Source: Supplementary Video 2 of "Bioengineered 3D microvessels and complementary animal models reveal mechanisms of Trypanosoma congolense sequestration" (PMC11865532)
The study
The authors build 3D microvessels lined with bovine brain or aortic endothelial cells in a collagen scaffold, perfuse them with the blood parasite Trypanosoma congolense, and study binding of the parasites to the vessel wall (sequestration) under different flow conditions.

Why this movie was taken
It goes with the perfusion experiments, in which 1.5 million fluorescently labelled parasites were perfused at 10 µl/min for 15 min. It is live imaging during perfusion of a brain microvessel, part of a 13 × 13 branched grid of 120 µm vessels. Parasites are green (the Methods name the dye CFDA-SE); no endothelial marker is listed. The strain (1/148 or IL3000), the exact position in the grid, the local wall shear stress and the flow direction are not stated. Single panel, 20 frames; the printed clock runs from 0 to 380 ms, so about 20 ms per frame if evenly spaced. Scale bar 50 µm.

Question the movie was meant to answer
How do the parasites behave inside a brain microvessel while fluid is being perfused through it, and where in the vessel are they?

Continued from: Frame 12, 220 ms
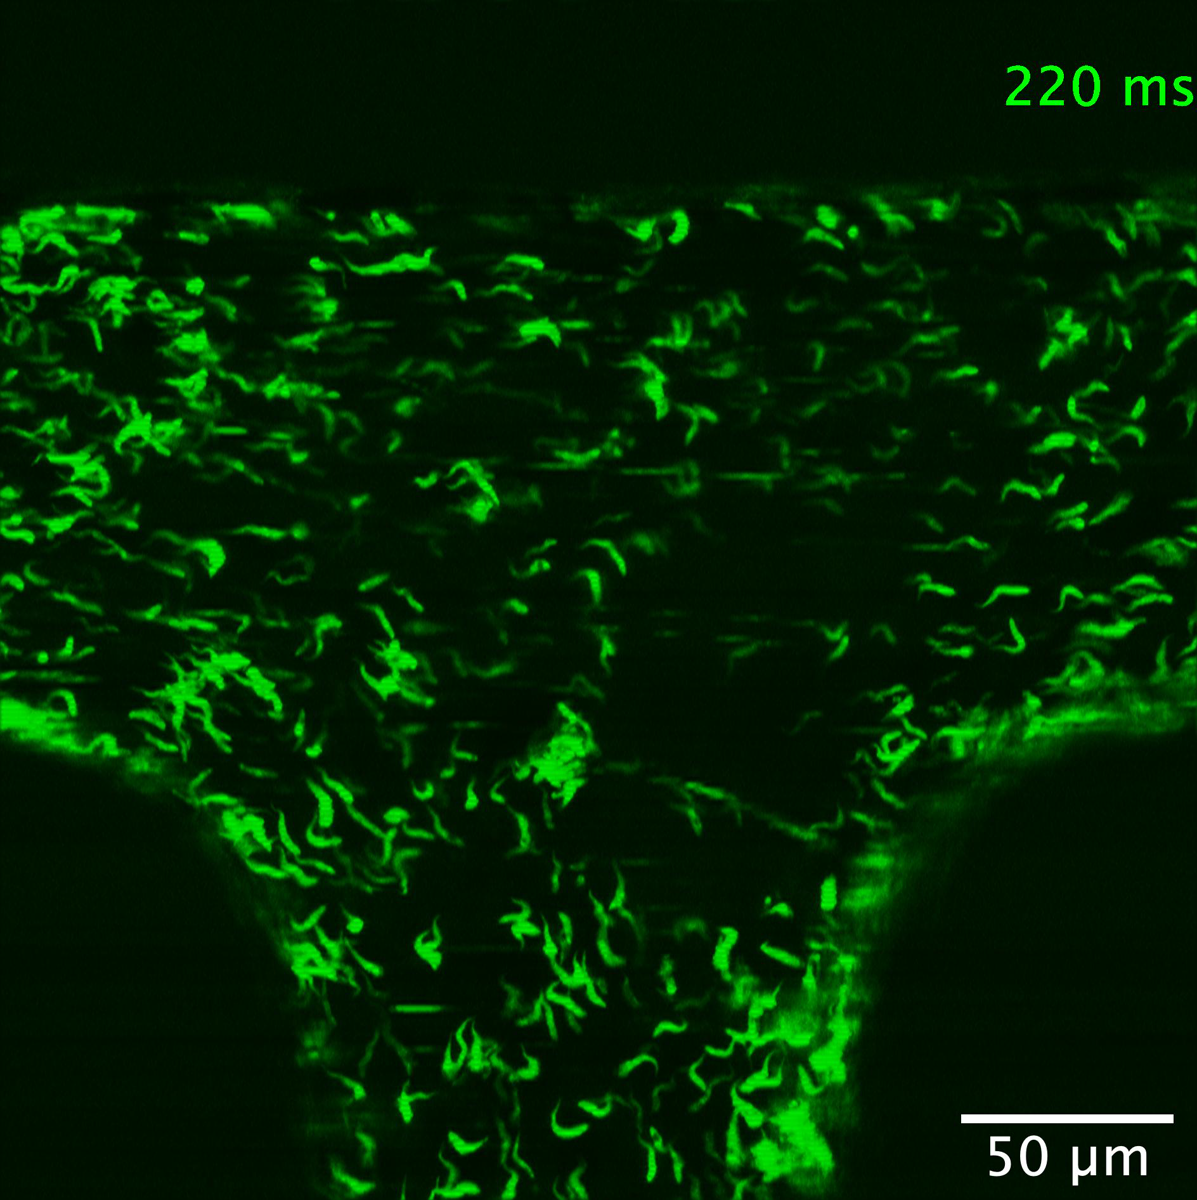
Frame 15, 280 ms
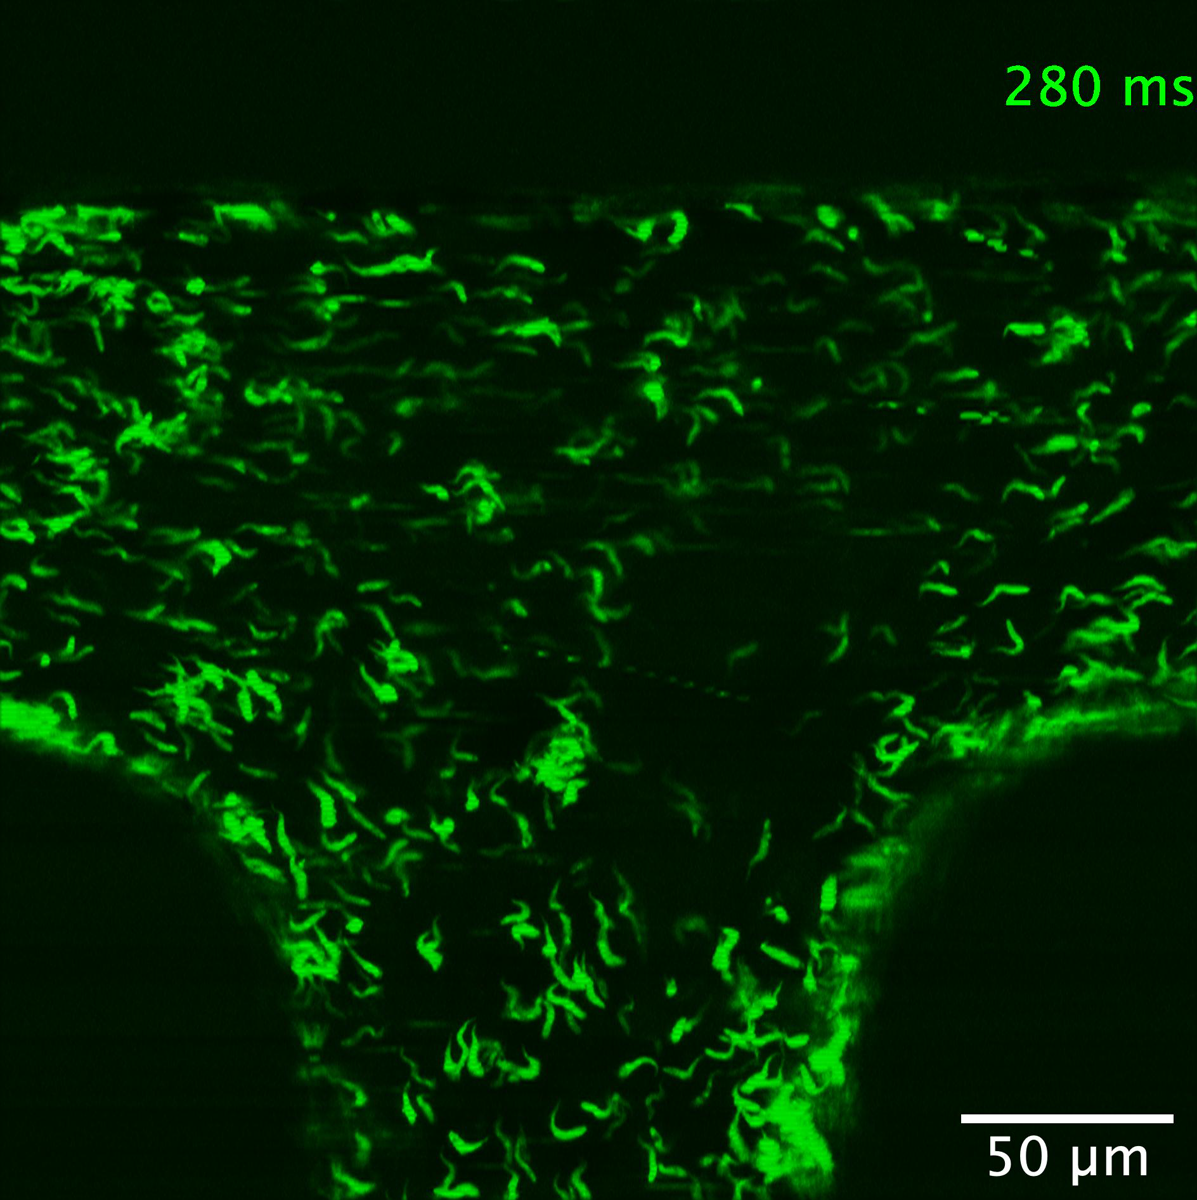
The perfusate keeps sweeping suspended parasites past a held population that mostly beats in place, with a few additions. In the branch mouth, near the less crowded shoulder, two wavy cells appear at 260 ms where there were none at 240 ms; one remains at 280 ms, so it has probably just caught on the wall or come into focus. In the crowded arm, a hooked body visible from 240 ms persists, either newly caught or reoriented. A clump near the crowded shoulder draws together by 260 ms and splays again by 280 ms without leaving its site, probably through flagellar beating.

The 220 ms streak is gone by 240 ms, while the wavy cell beneath it is still there at 280 ms. At 280 ms a dotted row about 57 µm long crosses the sparse mid-junction; if it is one cell crossing within a frame, it moves at 2.8 mm/s or more by the printed clock, far beyond swimming speed. This row and dashes near the main vessel's straight outer wall at 240 and 280 ms share a slant, sinking toward the branch side as they run toward the less crowded arm. Line-by-line scanning of cells moving along the vessel probably produces much of it.

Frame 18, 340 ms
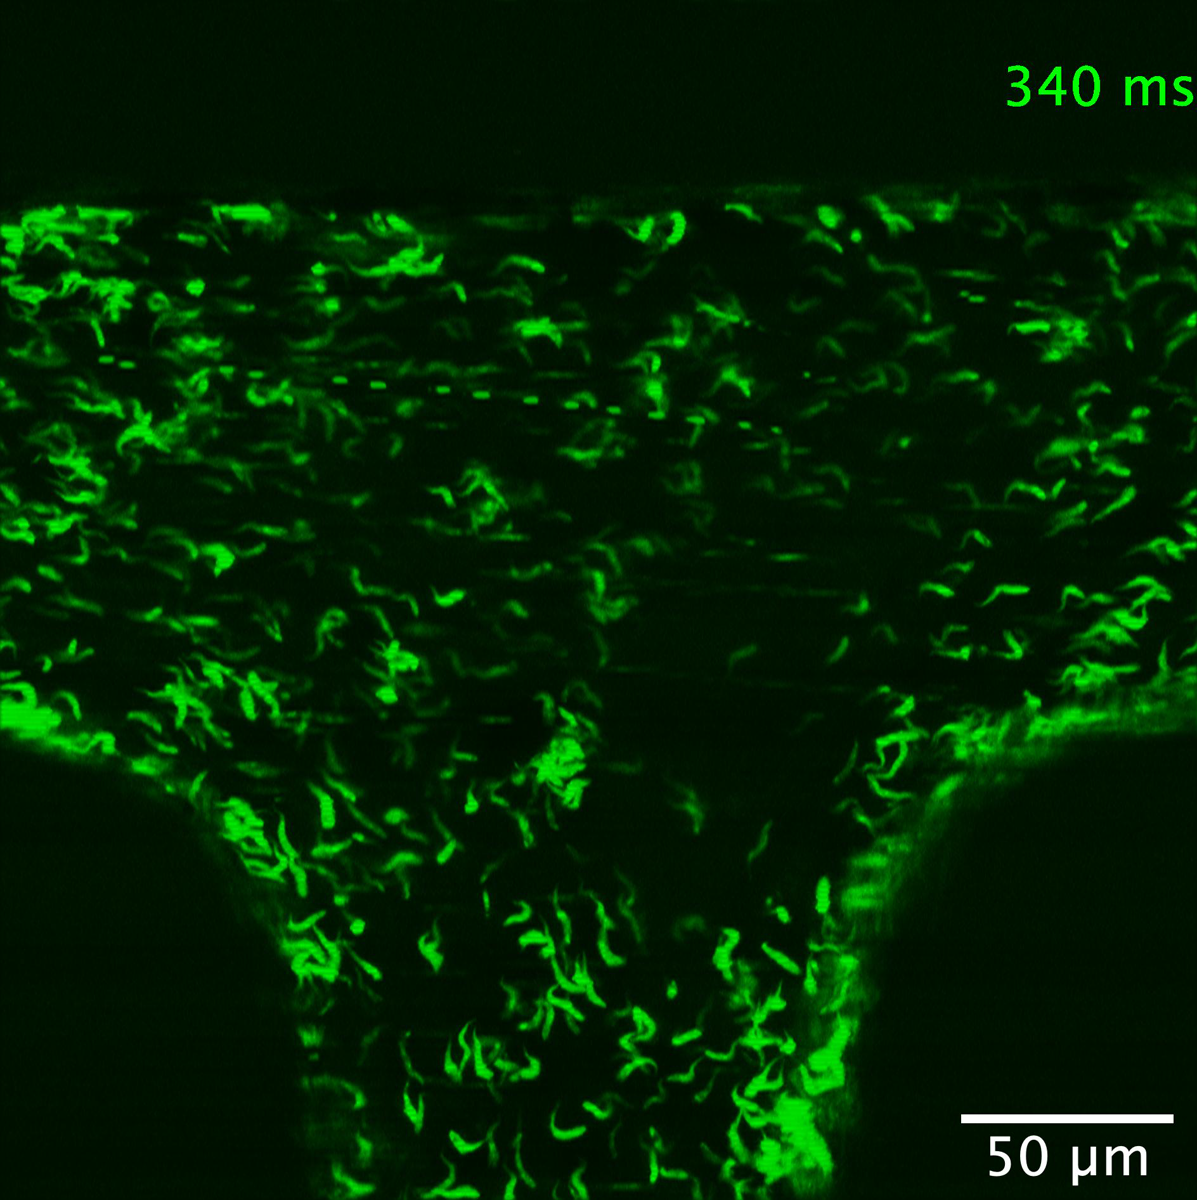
The medium keeps driving fast, suspended parasites along the main vessel while held cells beat in place. At 340 ms a dotted row about 160 µm long spans from the crowded arm past the mid-junction. Its dashes are each one scan line high, paired as in bidirectional scanning, and advance about 10 µm per line. A cell crossing within a 20 ms frame would move at 8 mm/s or more; if the lines divide that time evenly, it would exceed 100 mm/s, well above the roughly 15 mm/s mean expected even if all 10 µl/min entered one 120 µm vessel. The true speed is therefore uncertain, but it is transport by flow. Rows at 300, 320 and 340 ms all sink the same way, so these cells probably share one direction; if scanning starts at the outer wall, flow runs from the crowded arm toward the sparser one, which agrees with the slower bodies seen drifting earlier.

The central clump and the mid-vessel clumps beneath the rows remain despite this traffic, so they are probably attached where flow near the wall is slower. In the crowded arm, a bright body visible from 320 ms beside a wavy cell is still there at 340 ms. Deeper in the branch, a bright coiled body appears just beside a held cell at 300 ms and uncoils by 340 ms, a probable new arrival. An elongated group near the outer wall also thickens at 340 ms, by capture or refocusing.

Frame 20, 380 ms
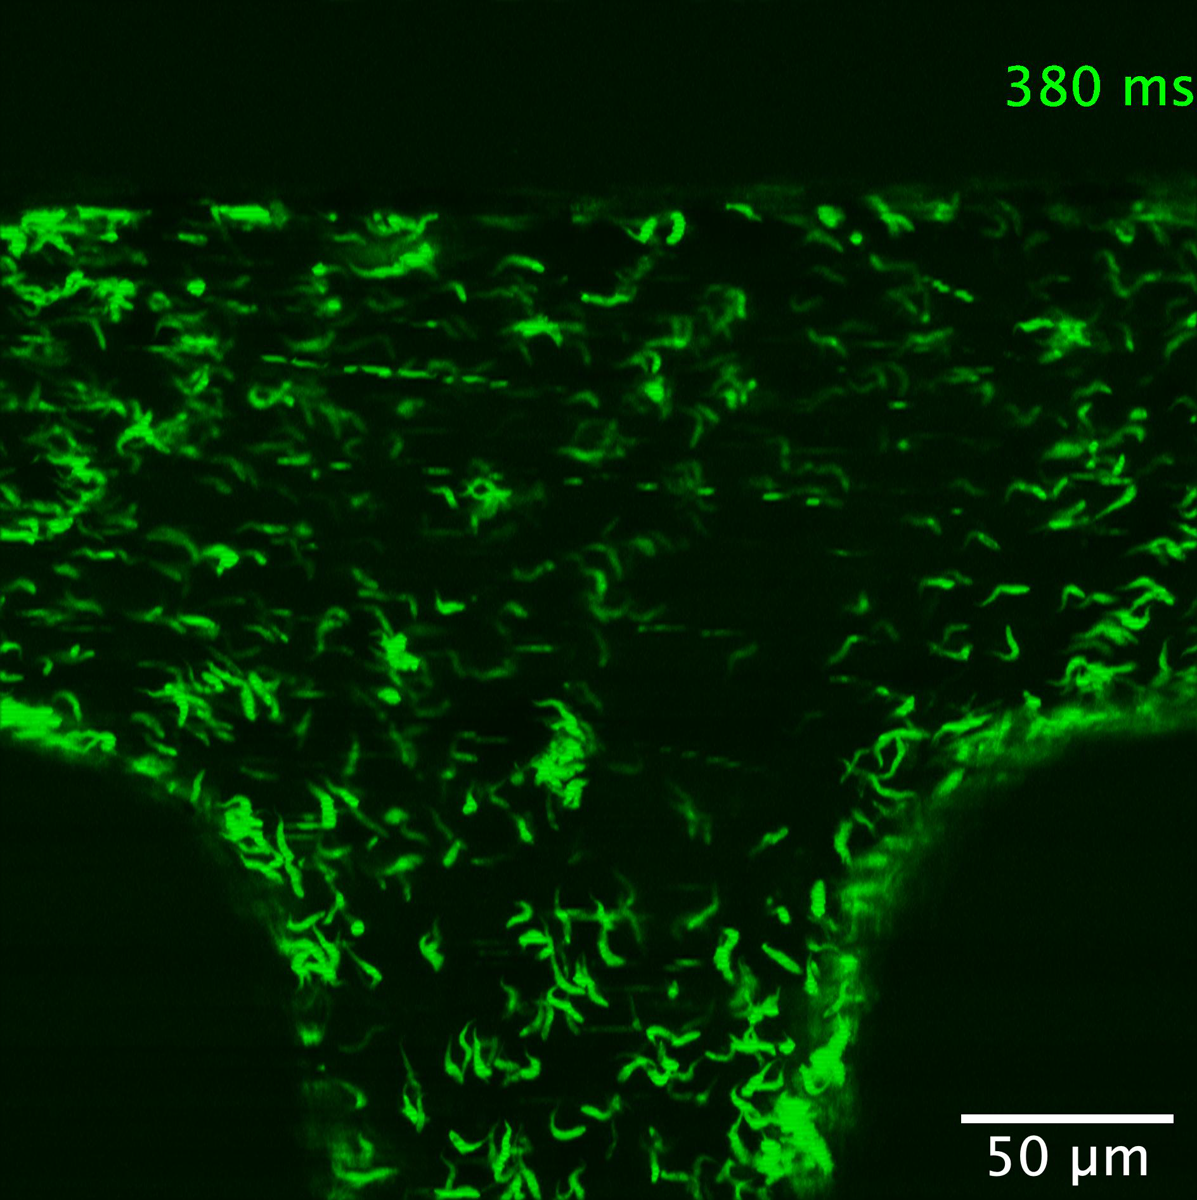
The held parasites keep their sites as the perfusate sweeps others past, but they now change shape much less from frame to frame than at the start. At sites occupied throughout, the mismatch between successive frames has fallen to about a third of its first value, so beating has probably slowed or weakened, perhaps from light exposure or from bodies settling under drag; nothing here reports the cause. The central clump still arches its upper bodies in the branch mouth, and a mid-vessel clump gathers into a ring without moving. At about 6 Hz, one rate measured for *T. congolense* [PMC4752354], 380 ms spans only two or three beats. Tethering to endothelium remains the best explanation for cells that stay, though no flagellar contact is resolved.

Suspended cells leave two kinds of trace near the central clump: a steep dotted trail about 25 µm long, running into the branch at 360 ms, and a shallower row at 380 ms. Scanning slants both, but the difference probably reflects unequal speeds or headings where flow divides.

Deeper in the branch, the body that had uncoiled beside a held cell overlaps that cell at 360 ms and lies with it as a linked chain at 380 ms, so drifting parasites may collect on held ones. Nearby, a thin hook over another held cell at 360 ms is gone by 380 ms, probably a passer-by. A curved body on the shoulder at 380 ms may be captured or refocused.

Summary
A junction of brain microvessels, lined with unlabelled bovine endothelium, holds many *T. congolense* while the perfusate carries others past. CFDA-SE marks parasite bodies but does not report adhesion. At 0 ms, parasites already occupy the main vessel, the side branch and the shoulders between them. From 20 ms, many cells and clumps bend or reshape without leaving their sites. About 60% of the area they cover at 0 ms still lies within 1.4 µm of a parasite at 380 ms, against about 32% expected by chance. The clump in the branch mouth remains throughout, so its cells are probably tethered, often by the flagellum in other work [PMC9307270]. Shape change at held sites falls to about a third of its first value, so beating probably weakens; the cause is not shown.

Meanwhile, streaks and dotted rows change between frames, as at 60, 160, 280, 340 and 380 ms. They are probably suspended parasites carried far faster than trypanosomes swim. Slower bodies give direction: one moves about 16 µm into the branch between 60 and 100 ms, and another about 10 µm away from the junction in the sparser arm between 160 and 220 ms. Across the movie, short-lived signal shifts the same ways in nearly every pair of frames in the branch and sparser arm, so flow probably runs from the crowded arm and divides between them. Both named bodies then stay, the first to 380 ms, so they were probably captured.

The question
The movie answers the question partly. It shows parasites behaving in two ways: many beat in place, and others are swept along, with a few passing from the second group to the first. Comparing 0, 60, 160, 280 and 380 ms shows the persistence best, the rows at 60, 280 and 340 ms show transport best, and 60 to 160 ms in the branch shows capture best. Held parasites lie across the main vessel and the branch, with dense groups along the walls and shoulders and fewer in the mid-junction. Cells over the middle of the vessel are probably on its near or far wall, but one optical plane cannot confirm that. The 380 ms recording does not resolve flagellar contacts, attachment lasting seconds or more, or dependence on shear. Absolute speeds are also uncertain: dash spacing and the printed 20 ms interval together imply flow faster than the stated perfusion should give.

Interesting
Held parasites lie in clumps as well as singly, and both the cell carried into the branch and a late arrival there settled against a held cell. Bound cells may shelter or catch others, or parasites may arrive already clumped. The contacts are clear, but the cause is a guess. Two-colour parasites added in sequence, imaged for minutes, would test it.

Many held bodies follow the local vessel axis, with the thick end usually downstream: in about 85% of clear cases in the sparser arm, 84% on the crowded shoulder and 70% in the branch, but with no bias in the crowded arm. The tapered end is normally the anterior, flagellar end, so drag probably trails bodies from a flagellar attachment. Counts include the same cells at several times. A flagellar marker with flow stopped and reversed would test it.

The mid-junction stays sparse while the arm that is probably upstream and the branch's opposite wall are crowded. Local shear, earlier delivery, endothelial differences or focal depth could explain this. The pattern is clear in this plane, its cause uncertain. Z-stacks, bead velocimetry and an endothelial label, before and after flow reversal, would separate these.

